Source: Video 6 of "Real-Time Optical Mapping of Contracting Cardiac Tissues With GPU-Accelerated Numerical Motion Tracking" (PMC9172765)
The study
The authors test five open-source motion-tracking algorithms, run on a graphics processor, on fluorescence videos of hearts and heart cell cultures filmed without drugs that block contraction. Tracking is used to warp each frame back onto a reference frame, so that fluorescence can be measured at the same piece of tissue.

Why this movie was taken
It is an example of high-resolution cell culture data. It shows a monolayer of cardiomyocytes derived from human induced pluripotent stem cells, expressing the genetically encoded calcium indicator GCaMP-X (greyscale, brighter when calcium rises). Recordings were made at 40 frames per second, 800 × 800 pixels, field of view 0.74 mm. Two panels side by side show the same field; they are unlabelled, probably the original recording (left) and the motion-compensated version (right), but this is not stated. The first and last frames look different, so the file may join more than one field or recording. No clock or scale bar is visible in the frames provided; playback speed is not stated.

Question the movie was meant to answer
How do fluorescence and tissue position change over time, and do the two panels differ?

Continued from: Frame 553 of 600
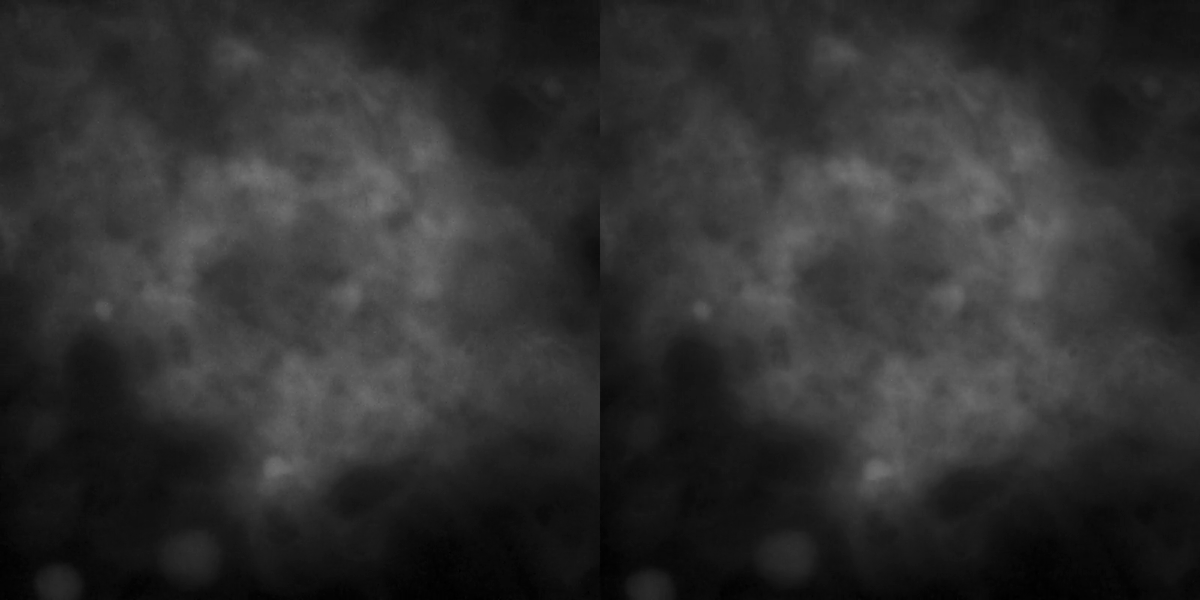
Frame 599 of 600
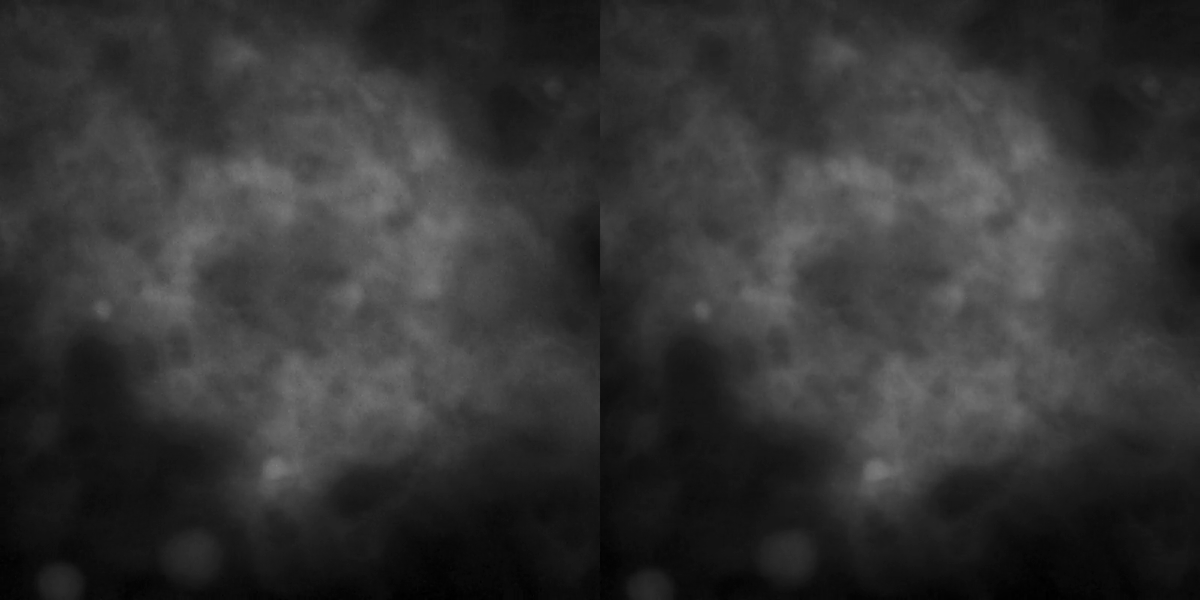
The island's cardiomyocytes finish clearing calcium, fire a third beat at this magnification and nearly recover before the recording ends. GCaMP-X signal is lowest at frame 560, strong by 568, highest near 575, then falls through 584, 591 and 599. Onset comes about 48 frames after the last (1.2 s if playback is one-to-one), so refilling of the sarcoplasmic reticulum still keeps pace with release. The core fills in by 568 and is clearly darker than the ring by 584. The small cell at its edge brightens and fades strongly, so calcium-independent fluorescence cannot be its main signal. The rounded bodies change little.

In the left panel the island again creeps inward by about 1 µm before release, closes on its core by 3–5 µm at 568–579, opens between 581 and 587 and slightly overshoots by 591, while the right panel holds it nearly still. This third repeat, with the same size and delay, fits the island shortening and relaxing with each calcium transient; surrounding cells may add the small overshoot and creep. Both panels show the same transient, so calcium dominates brightness, and tracking mainly removes displacement.

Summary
Human iPSC-derived cardiomyocytes fire shared, rhythmic calcium transients, and in both fields the tissue contracts with each beat, weakly in the sheet and clearly in the island. GCaMP-X turns upward within a frame or so as calcium is released, crests about 15 frames after onset and fades over roughly 35 more. Known mechanisms explain this shape: gap junctions spread the trigger, ryanodine receptors release calcium quickly, and SERCA and the sodium-calcium exchanger remove it more slowly.

Four clips are joined, with cuts at frames 151, 301 and 451, and three release onsets in each, counting the one already under way at frame 1. Beats recur every 51 frames in the sheet and 48–49 in the island (about 1.3 and 1.2 s at one-to-one playback). Each field appears whole, then twofold enlarged. The enlarged clips could replay the same beats, so the transients may not be independent. Taking the whole field as 0.74 mm, the sheet moves mostly by less than half a micrometre, up to about 1.5 µm at one patch's margin. The island's margin closes 3–5 µm on its core and its area shrinks by 5–6%. Shortening begins with the calcium upstroke, is held through the crest and ends while calcium is still falling, 20–27 frames after onset. Pacing and spontaneous beating cannot be distinguished.

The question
The movie answers this largely. Fluorescence over time is clear: the cells brighten and fade in every clip, alike in both panels (low at 102, crest near 117; low near 206, crest near 222), so the transients mainly reflect calcium. Position differs by field and by panel. In the left panel the sheet shifts slightly with each beat (164–176, 211–229, 263–273) and the island strongly (330–336, 382–387, 473–482, 521–531, 568–579). In the right panel both stay within a fraction of a micrometre. This strongly supports original versus motion-compensated panels, though they are unlabelled. Without a motion-free or second-colour reference, the movie cannot show how much of the remaining brightness change is artefact, or compare the five algorithms.

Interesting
1. The island's core fills in early and empties first (327–344, 479–491, 568–584): it falls to half height about 28 frames after onset, against about 35 at the outskirts. Core cells may be of a different subtype or maturity, with faster SERCA uptake; overlying out-of-focus light could contribute. The pattern is convincing, the cause uncertain. Confocal calcium imaging, caffeine release and SERCA or chamber-marker staining would test it.

2. Neighbours in the first sheet keep distinct time courses: the streak reaches half height about two frames before the small cell beside it, in every beat. Differences in release or indicator buffering could explain this. I am fairly sure of the pattern. Per-cell kinetics against GCaMP-X level, checked with a low-affinity dye and a voltage indicator, would separate these from conduction delay.

3. The island contracts onto its own core, so its main movement is not a pull by neighbours, which would spread it. After relaxing it overshoots slightly outward, then creeps about 1 µm inward before the next release, while calcium is still falling. Passive recoil, or slower surrounding cells that pull on the relaxed core and then let go, could cause this. The timing is secure, the source is not. Traction force microscopy, local myosin inhibition or cutting the island's connections would locate it.

